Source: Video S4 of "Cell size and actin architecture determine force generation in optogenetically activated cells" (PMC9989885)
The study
The authors use blue light to activate RhoA, a regulator of actomyosin contraction, in single NIH 3T3 mouse fibroblasts on adhesive micropatterns, measure the force exerted on a soft gel, and model the response. The cells stably express CIBN-GFP-CAAX at the membrane and a CRY2-based optoGEF-RhoA; blue light controls the localization of the activator (ArhGEF11).

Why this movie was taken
It accompanies the force measurements by showing actin in a live cell on a disc-shaped fibronectin pattern during a photoactivation (PA) experiment. The orange signal is actin; for live imaging the methods give SiR-actin (100 nM, with verapamil) and a confocal microscope. Single panel, one cell. The clock runs from 00:00 to 13:50; it is labelled "hs", but 84 frames fit minutes:seconds at about 10 s per frame. Scale bar 5 µm. Disc size, pulse length for this movie and the moment of the light pulse are not stated.

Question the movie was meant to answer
Does the organization of the actin cytoskeleton change over a photoactivation experiment, and if so, how and where?

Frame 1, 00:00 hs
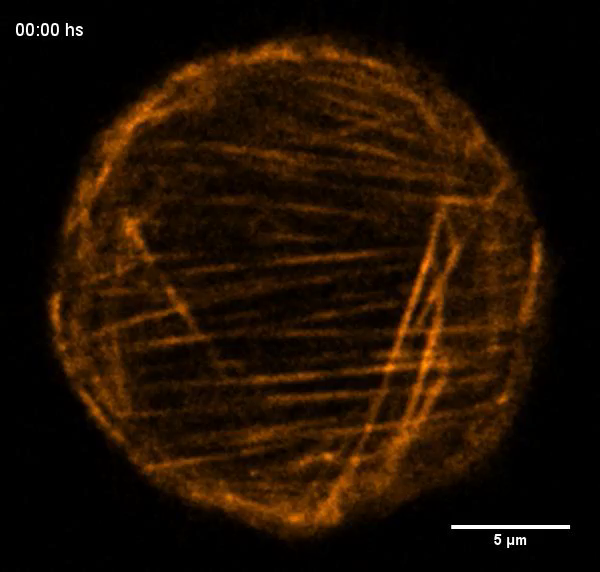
This fibroblast is spread on a round fibronectin island, where integrin adhesions anchor its actin cytoskeleton to the substrate. Myosin II pulls on the actin bundles, and the adhesions pass that tension to the substrate. RhoA sets the level: through ROCK it raises myosin activity, and through formins it promotes actin assembly. Here blue light should make CRY2 bind CIBN at the membrane, bringing ArhGEF11 to RhoA there. The test is whether the extra contraction reorganizes the actin or simply loads the existing network harder.

At the start the cell already has a well-developed contractile network. SiR-actin, which binds filamentous actin, marks a cortical rim of curved bundles around a cell about 20 µm across. Many thin, nearly parallel stress fibers span the interior, so the cell has chosen one main axis although the disc favors none. A few thicker bundles cut steeply across them on one flank and converge on the edge, and a fainter, beaded one crosses the opposite flank. One of the thick bundles meets a short bundle at a sharp corner, which suggests forces balanced at a junction. Their crossing without deflecting the thin fibers suggests that they lie at another height, though one plane cannot prove it. Whether light has already been given is unknown, so this frame is a reference, not necessarily a resting state.

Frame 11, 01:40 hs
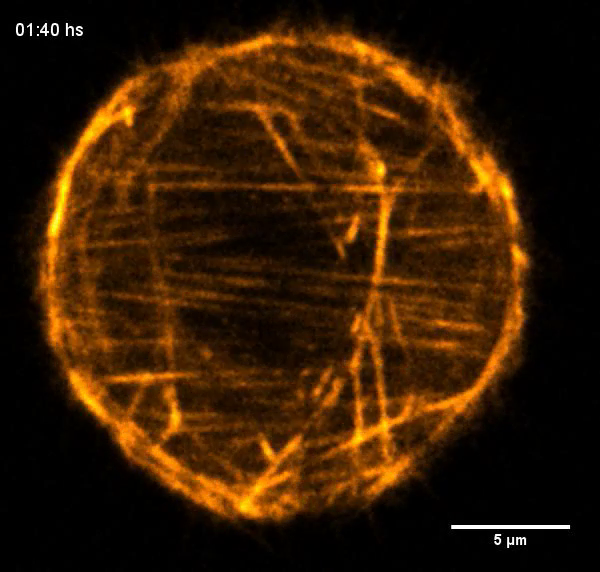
The fibroblast keeps its round, anchored shape while rebuilding much of the actin inside it. The original steep bundles fade early, and new ones then form on both flanks. On one flank they include a fan gathered into a dense node, which is gone one frame later, and a straight, branching bundle now. On the other they include an oblique pair and a long, straight bundle just before this frame. The transverse fibers keep their axis though they thin out centrally, so steep bundles take a growing share of the interior. They look like a short-lived population, probably formed by myosin gathering filaments. Focus drift could exaggerate their turnover.

Fibroblast stress fibers usually last minutes or longer, so replacement within tens of seconds is implausible. The paper's force movies use the label "hs" for clocks that run past an hour, so this clock is probably hours:minutes, about 10 minutes per frame.

The rim gains actin signal and becomes more continuous, with fine spikes beyond it, perhaps filopodia or retraction fibers. The interior also brightens by more than half, so continued SiR-actin uptake explains much of the rise, though RhoA-driven assembly could add to it. The rise is gradual, so no light response can be identified.

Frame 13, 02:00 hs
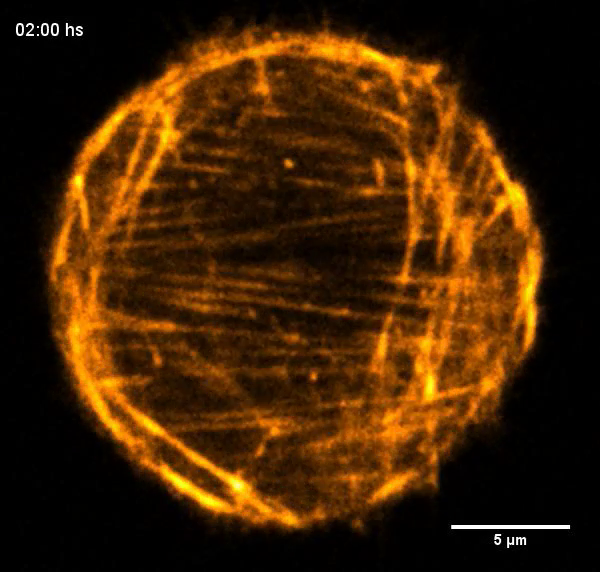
The fibroblast keeps replacing its steep bundles while holding its footprint and its transverse fiber axis. The straight, branching bundle gives way to a dense oblique bundle linked to a node on the rim, and then to several looser, roughly parallel strands nearer that edge. A pair of steep bundles also strengthens on the opposite flank, where the previous long one had faded, so both flanks keep cycling through such bundles.

Bundles that flank the transverse fibers and follow the nearby edge resemble the arcs that myosin gathers from peripheral actin in other spread cells, where they fuse sideways into thicker bundles as they flow inward (PMC4714978). I would guess a similar process here, with the short oblique strands at the rim node tying arcs to an adhesion.

The rim is remodeling too: on one lower flank a chord-like bundle now stands apart from it, and on the other its smooth band has become ragged and broken. That weakens my earlier reading of a steadily more continuous rim. With no overall shrinkage and changes in several places, this looks like ongoing turnover, not a distinct light response.

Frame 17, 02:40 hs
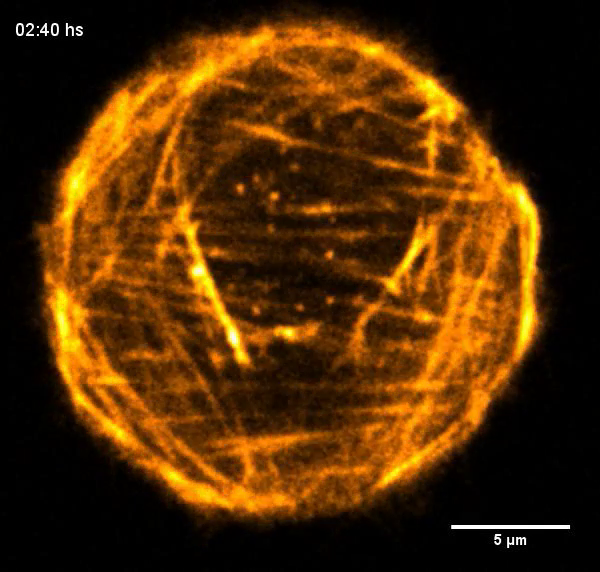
The fibroblast now gathers its steep bundles around an actin-poor central zone about 10 µm wide, so its interior looks more like a ring of arcs than a sheet of parallel fibers. On one flank, several strands merge into a dense node, straighten into a single oblique cable, then split and leave short, thick remnants. Opposite, a bundle appears a few micrometres farther inward and keeps roughly that position, ending as a short bright bar. Merging, then shortening, fits myosin compacting and later breaking arcs that flow inward. In other spread cells arcs move at fractions of a micrometre per minute, which suits about 10 minutes per frame.

The central zone is nucleus-sized, so the nucleus may stop the arcs. Transverse fibers there become fewer and shorter, and puncta appear, perhaps remnants of dismantled bundles; a slightly higher focal plane could contribute. The ragged, notched part of the rim has closed again, and the footprint holds. Contractile remodeling is clear; a light trigger is not.

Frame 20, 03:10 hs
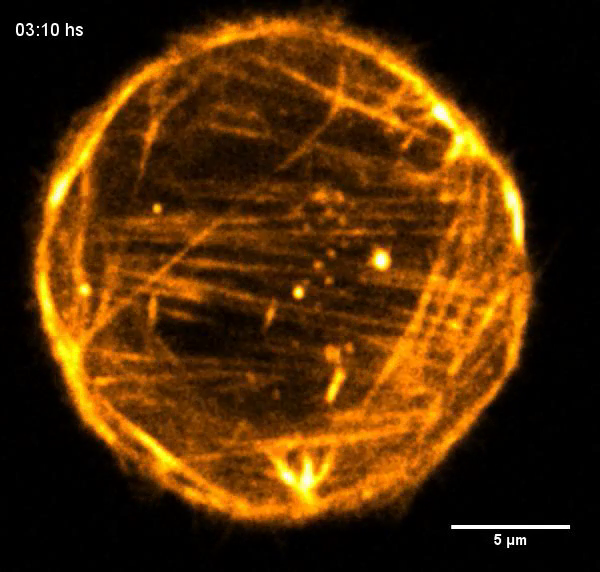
The fibroblast has collapsed the short, thick bar beside its center and restored transverse fibers across the middle, so the ring of arcs was a passing state. The bar is gone within one frame, and a compact round spot sits within about 1 µm of where its inner end lay. Collapse or severing is therefore likelier than inward flow, though a focus change could mimic it. The returning fibers show that the actin-poor zone was not lasting, which weakens my idea that the nucleus holds arcs around it.

New arcs form meanwhile. On the opposite flank a strong steep bundle appears, then loosens into strands that cross the transverse fibers as a lattice. A dense node with several legs forms near the lower rim, is gone a frame later, and a fan of short thick strands then spreads from nearly the same place, probably sharing its load with an adhesion there. Larger round actin bodies also appear and persist, perhaps collapsed bundle remnants or actin-coated vesicles.

The upper flank's broad, multi-stranded rim becomes a narrow cable, consistent with bundling under tension. The footprint holds, and none of this singles out a light pulse.

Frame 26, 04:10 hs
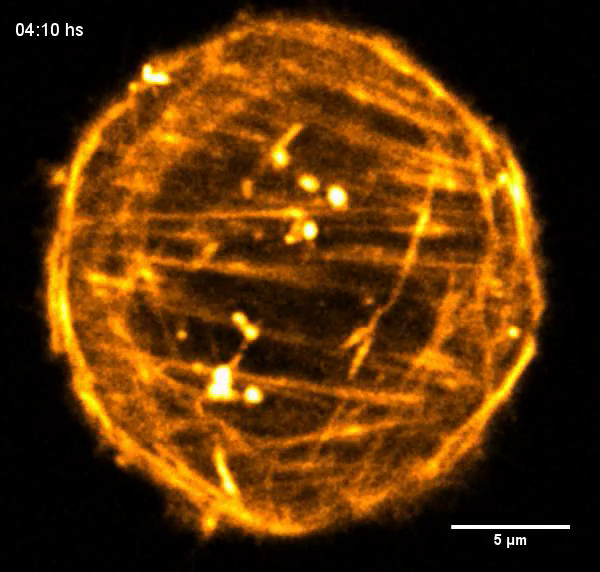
The fibroblast is now compacting more of its bundled actin into dense bodies that gather inside the cell. The rim fan collapses into a spot within one frame, and a knot forms along a long oblique bundle. Short rods shrink into blobs, several still joined by thin strands. Near the densely bundled upper rim, compact pieces appear progressively deeper and end beside the central puncta. If they are the same structures, they moved about 5 µm in 40 minutes on the hours:minutes reading, a plausible speed for inward actin flow.

Myosin probably pulls bundles that have lost an anchor into these knots. The attached strands favor collapsed bundles over actin-coated vesicles, at least for the larger bodies. The probe itself is a serious alternative or helper: in HeLa cells SiR-actin from 0.1 µM upward formed bright actin aggregates within 6 h, and adding verapamil promoted aggregation (PMC12684325), and this study lists that dose with verapamil. Light damage might also contribute.

The lattice opposite loosens, leaving a thin arc with a frayed end. A few long transverse fibers and the footprint persist, so the cell stays anchored. Scattered, stepwise collapse still marks no identifiable light pulse.

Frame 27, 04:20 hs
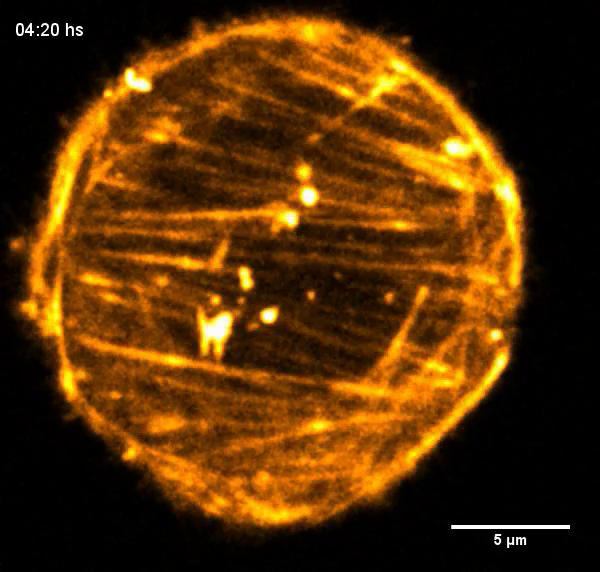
The fibroblast draws its dense actin bodies further inward while its transverse network becomes finer and more complete. The lower cluster and the pair above it move roughly 1.5-2 µm toward the middle, beyond the small shift of the whole cell. The main body leaves the long transverse fiber without bending it, so it is probably not attached there and may lie at another height. Strands still project from it, in keeping with collapsed bundles. The upper bodies barely move, so the inward flow is local.

Fine parallel fibers now cross the actin-poor center, though a lower focal plane could also reveal them. The long oblique bundle is replaced by a shorter bar splaying onto a transverse fiber; it may have shortened, or a neighboring diffuse band may have condensed. A new oblique bundle joins the upper rim.

The rim sharpens into a straighter cable on one lower flank, next to a weak gap, but becomes ragged on the other. This uneven exchange still shows no clear light response.

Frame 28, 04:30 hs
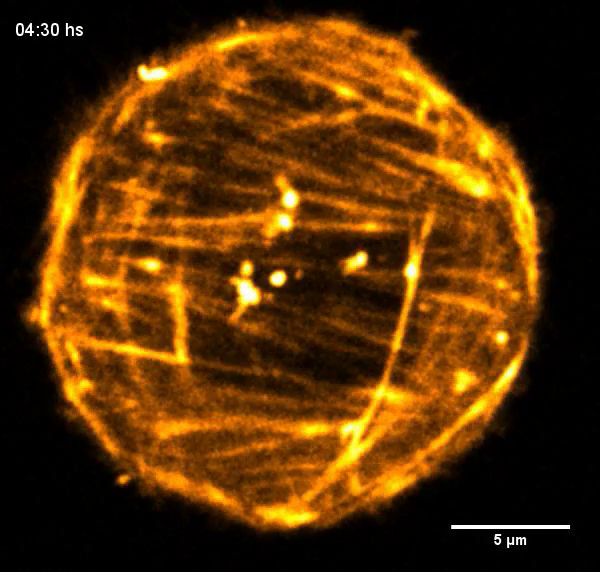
The fibroblast concentrates its steep actin into one long contractile cable. Where a roughly 4 µm bar stood, a cable of about 13 µm now runs from a forked inner end to the lower rim, probably assembled by myosin pulling neighboring strands together, though extension of the old bar is equally possible. It bows toward the nearby edge like an arc, bends at a dense node, and has bright junctions where transverse fibers meet it. The bend at the node suggests mechanical coupling for this cable, against my earlier idea that steep bundles lie at another height; the bright junctions add little, because overlapping fibers brighten where they cross.

On the opposite flank, a short steep bar meets a transverse fiber at a sharp corner; that fiber is dense toward the rim but faint beyond it, as if tension now passes through the bar.

The lower dense bodies move another 2 µm or so centrally, continuing the inward flow, and the upper rim loosens into strands. The footprint holds, so tension is being rerouted between anchors, with no identifiable light pulse.

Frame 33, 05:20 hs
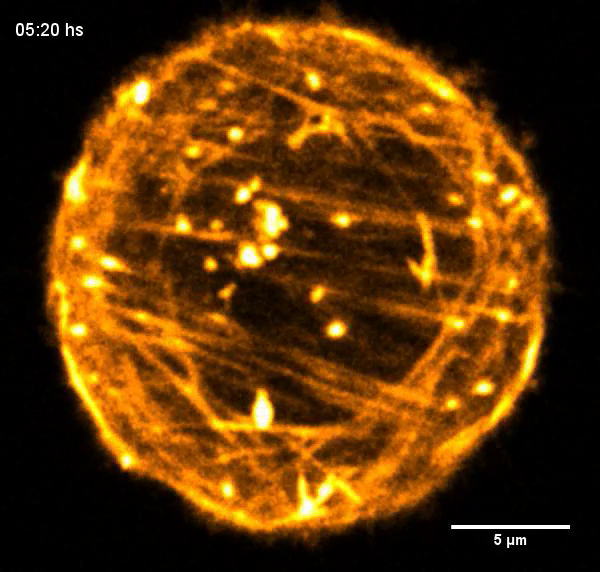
The fibroblast breaks its long cable apart and compacts more of its bundled actin into dense bodies. The cable first splays into strands fanning from the lower rim. A smooth arc then spans the same flank from a node near the upper rim, and is gone a frame later. At 05:00 long oblique cables briefly cross the upper half and run down to the opposite flank, again for a single frame. Afterward a spiky body inside the first flank loses its spikes and drifts about 1.5 µm inward, probably a collapsed bundle remnant. The sharp-cornered bar opposite also vanishes, so the tension routes I inferred were brief.

The two central clusters draw together from nearly 4 µm apart to under 2 µm, quickly at first, then slowly, as if one contractile mesh is gathering them. New bodies dot the periphery, some on transverse fibers; SiR-actin stabilization could help them persist.

Faint arcs again enclose a nucleus-sized zone, which partly revives the nuclear-barrier idea. Lower transverse fibers now slant, yet the footprint holds; no light response stands out.

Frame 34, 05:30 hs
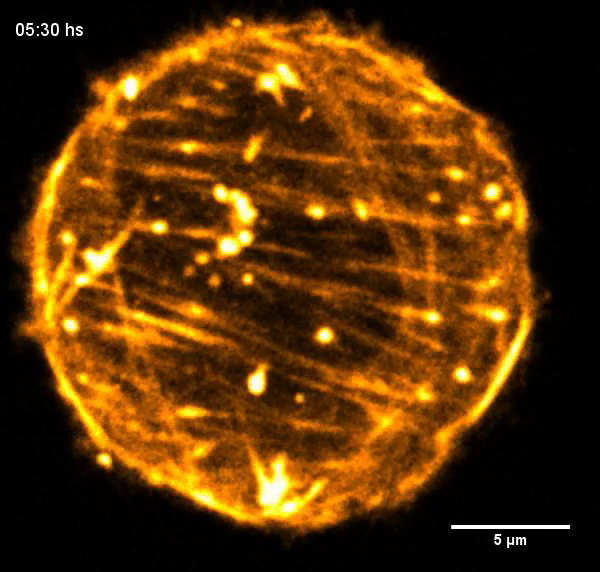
The fibroblast builds a new contractile junction on one flank while dismantling several steep bundles elsewhere. Allowing for a small shift of the whole cell, the node lies where a compact actin body already sat. That body is now larger and has arms reaching inward to a transverse fiber, while strands beside it converge on the rim. So dense bodies may not all be dead-end debris, as I had implied; some may act as nodes that collect filaments, probably through myosin. The neighboring rim condenses from a diffuse band into a smooth cable, consistent with bundling under tension.

The lower chord-like fiber has gone, and the spiky body beside it sits about 1 µm farther inward, perhaps released. The lower rim fan thickens, while the hooked bar opposite disappears. Fine transverse fibers replace much of the enclosing arc, again weakening the nuclear-barrier idea, though refocusing could contribute. The footprint holds, and no light response stands out.

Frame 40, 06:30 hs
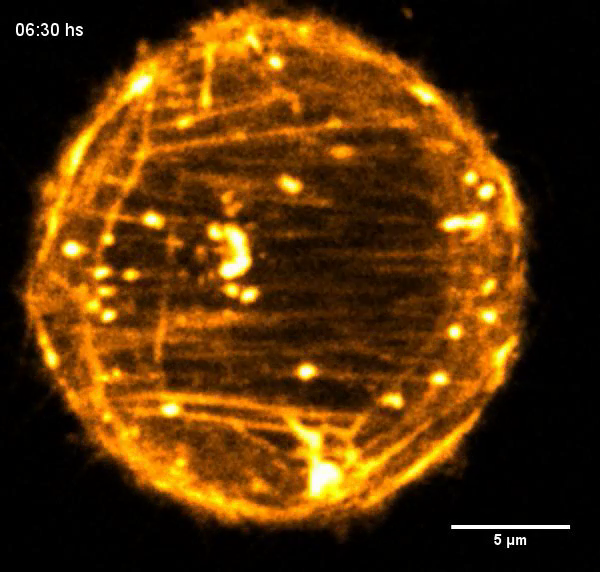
The fibroblast keeps rebuilding contractile junctions along its lower rim while its actin bodies gather at the center and the flanks. The lower rim fan is lost within one frame, as a branched body appears about 3 µm inside and soon compacts into a hook, perhaps a released bundle collapsing. A long cable then crosses the adjacent flank, becomes an arc ending in a dense rod at the rim, and disappears. A larger node now joins the rim to nearly parallel transverse fibers. Repeated assembly in this sector suggests a lasting adhesion site serving short-lived bundles.

The former spiky body appears to join the central cluster, which fuses into a crescent, so the gathering continues. The flank junction proved brief: its arms vanished, leaving scattered bodies, which weakens my idea of it as a growing collecting node.

Slanted transverse fibers give way to fine, nearly parallel ones, restoring the original axis. The footprint holds, with no identifiable light response.

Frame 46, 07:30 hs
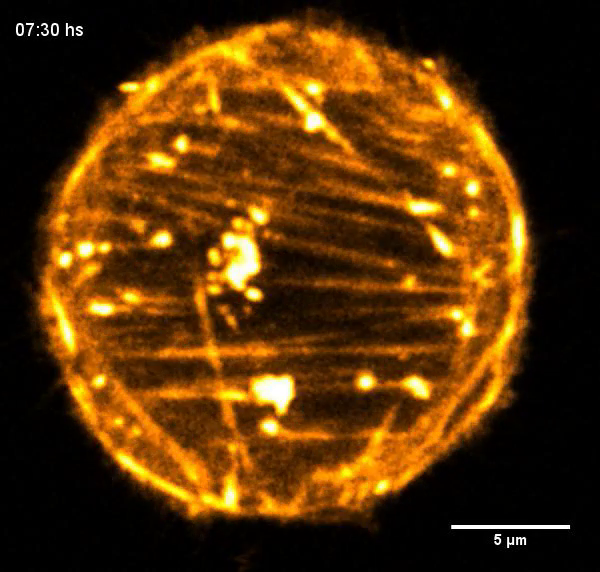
The fibroblast releases its largest contractile junction from the lower rim and reels it in as a dense actin body, so this node was not itself the lasting adhesion site. It first branches and loses its bright rim contact, then compacts and becomes suspended in an oblique cable. The body next swings back about 1.5 µm toward the rim, as if opposing arms were competing, before shedding most of them. It ends about 5 µm inside, at the end of a transverse fiber, probably still under myosin tension.

The rim it left is now flatter and looser, perhaps from weakened local anchorage, though most of the footprint holds. A thin steep fiber now links a neighboring rim spot to the central cluster, which keeps collecting: a body from above moves in by roughly 2 µm, fast then slow, and the crescent becomes lobed and denser.

Turnover of the interior network also slows. Even away from the dense bodies, the fiber pattern carries over from one frame to the next about twice as well by 07:00 as around 06:00, without a change in image sharpness. Filament stabilization by SiR-actin could do this; so could lower contractility. The upper transverse fibers tilt while the lower ones keep their axis. No light response is identifiable.

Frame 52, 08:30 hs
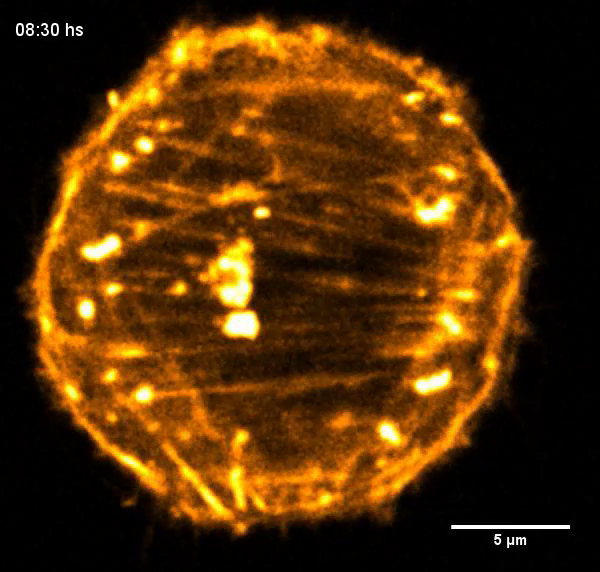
The fibroblast now draws its dense actin bodies in two opposing directions, so inward gathering is only part of its transport. The large body released from the lower rim travels centrally, first quickly, then slowly, until it abuts the central cluster. On the way it briefly caps a thick transverse fiber, which then shrinks to a stub toward the rim. A new small body also closes on the cluster from above, while the cluster absorbs its satellites.

Other bodies move outward along the transverse axis. One, trailing a fiber toward the rim, covers about 5 µm at a fairly steady pace; on both flanks, bodies linked by threads merge into short bars. Probably these fibers have lost one anchor and myosin shortens them toward the surviving one, though treadmilling could also carry them.

Remaining long fibers look fewer and fainter, and the rim becomes more angular, as if pulled between fewer strong anchors. Bundles converge again on the lower rim, supporting a lasting adhesion there. No light response stands out.

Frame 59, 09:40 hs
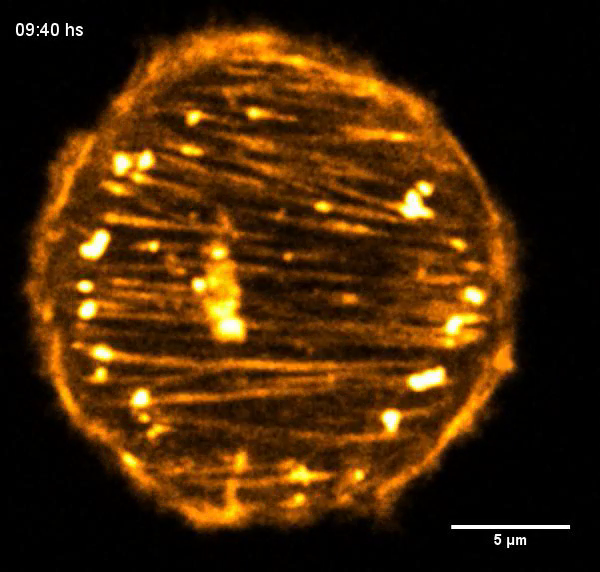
The fibroblast rebuilds its transverse stress fibers into a denser, nearly parallel array, so the loss of long fibers I noted last was temporary. They return steadily across the middle and upper cell, while the steep bundles at the lower rim disappear early, leaving a rod and a chord that condenses into a star-shaped body. The interior is now more aligned than at any time so far. RhoA-driven assembly could produce this, but so could ordinary turnover or SiR-actin, which by itself makes stress fibers more numerous and thicker in HeLa cells (PMC12684325).

The dense bodies on both flanks now mostly hold position, many capping fibers. One fiber stub compacts about 1 µm nearer the rim, and a long fiber later extends from it. Opposite, a body receiving a fan of fibers shifts inward by roughly 0.6 µm, as if they pull on it. So the flank bodies are probably linked to working fibers, not just remnants of failed ones.

The central cluster absorbs neighboring bodies, including the large one, yet dims as the fibers sharpen. The rim loses roughly a quarter of its signal and the interior dims less, so actin may be leaving the rim, though bleaching, fading label or a lowered focal plane could share the cause. The footprint holds, without an identifiable light response.

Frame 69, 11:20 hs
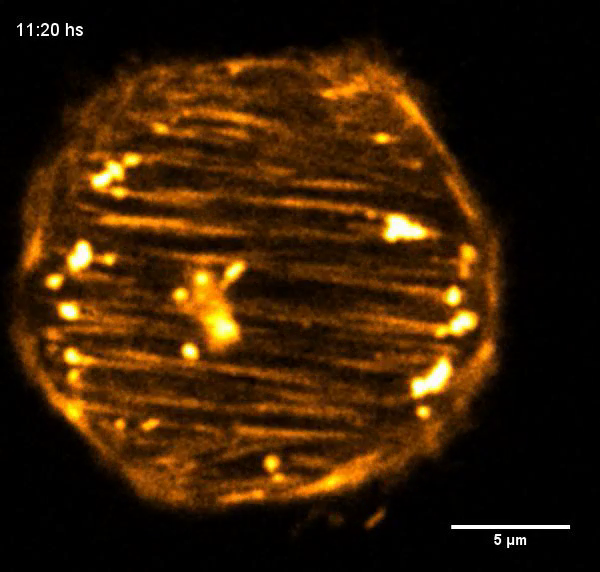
The fibroblast keeps its transverse stress fibers while merging more dense actin bodies and giving up part of its footprint. One body leaves the fan-bearing cluster's neighborhood and travels over 5 µm to join the central cluster, first quickly and obliquely across the fibers, then, after a pause, slowly along them. A second, at the far end of the cell, probably follows late. Because the fibers do not deflect, these bodies probably ride a separate contractile mesh.

The fan-bearing cluster swings about 2 µm inward and rebounds, as if competing arms pull on it, while a lower flank body moves along the rim and fuses with the neighboring bar.

Both edges that run alongside the fibers pull in relative to the dense bodies, the upper by about 1 µm and the lower by about half that, leaving actin scraps outside the lower one. The lower rim's steep bundles vanish, which weakens my idea of a lasting adhesion there. The cell narrows from about 21 to 19 µm across the fibers but not along them, and its rim becomes polygonal, as though fewer anchors carry the load. The rim also keeps dimming. RhoA activation could contribute, but the narrowing spreads over an hour or so on the hours:minutes reading, and nothing marks a light pulse.

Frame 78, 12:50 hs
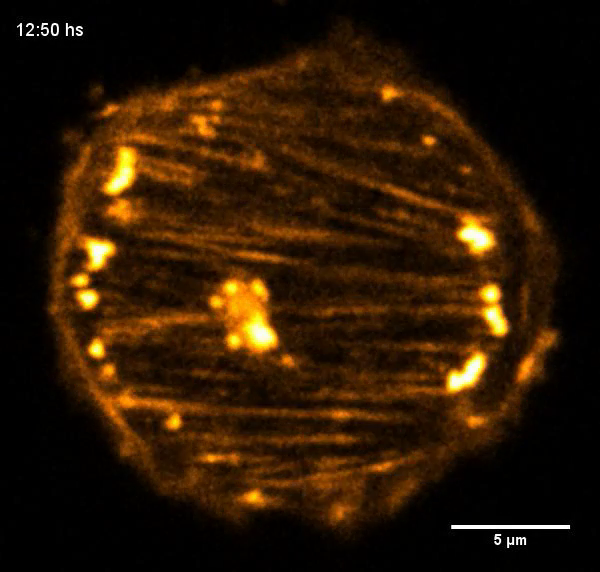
The fibroblast keeps gathering dense actin bodies, but no longer loses footprint; the narrowing I noted last has stopped and may partly reverse. One body from the lower edge crosses the transverse fibers and stops beside the central cluster: it barely moves at first, covers about 3.5 µm in 30 minutes on the hours:minutes reading, then slows and dims. This repeats the earlier deliveries and again fits pulling by a separate contractile mesh. The cluster's satellites also close onto it.

The fan-bearing cluster instead moves about 1.6 µm toward the rim, mostly early, and fuses with its outer neighbor. It then holds there while the upper fibers fade into a loose mesh and re-form obliquely, some briefly linking it with a body on the opposite flank. Flank bodies thus probably help organize new stress fibers, though a focus change could contribute to the fading.

The lower rim cable loosens and the upper rim grows more peaked. No light response stands out.

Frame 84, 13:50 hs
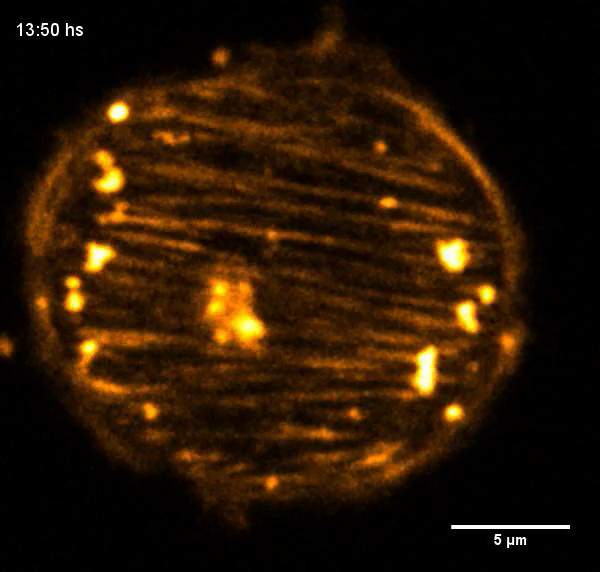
The fibroblast rebuilds a nearly parallel fiber array across its upper half while pulling the actin bodies on one flank inward. Allowing for whole-cell drift, that flank closes on the central cluster by about 0.5-1.3 µm. Its largest bar first tilts toward the fibers, then swings upright across them late on, and a linked pair separates. Uneven pull from attached fibers probably explains this, again tying flank bodies to working bundles. The lower long fibers break into shorter segments, so reinforcement is regional.

Diffuse actin at the upper rim condenses into a round body, suggesting compaction can start without a visible cable. On the bar's flank a rim flap rounds into an outside bead, then disappears, and the edge there smooths. The cell as a whole does not round up: it stays about 19 µm across the fibers and 21 µm along them, with peaks where the upper and lower edges have pulled in between remaining anchors.

By the end, actin has shifted from steep bundles toward persistent bodies beside a renewed transverse array, while the signal has fallen to about half its peak, most at the rim. This reorganization is clear, but without pulse timing or an unlit control it cannot be assigned to RhoA activation; SiR-actin or light stress could contribute.

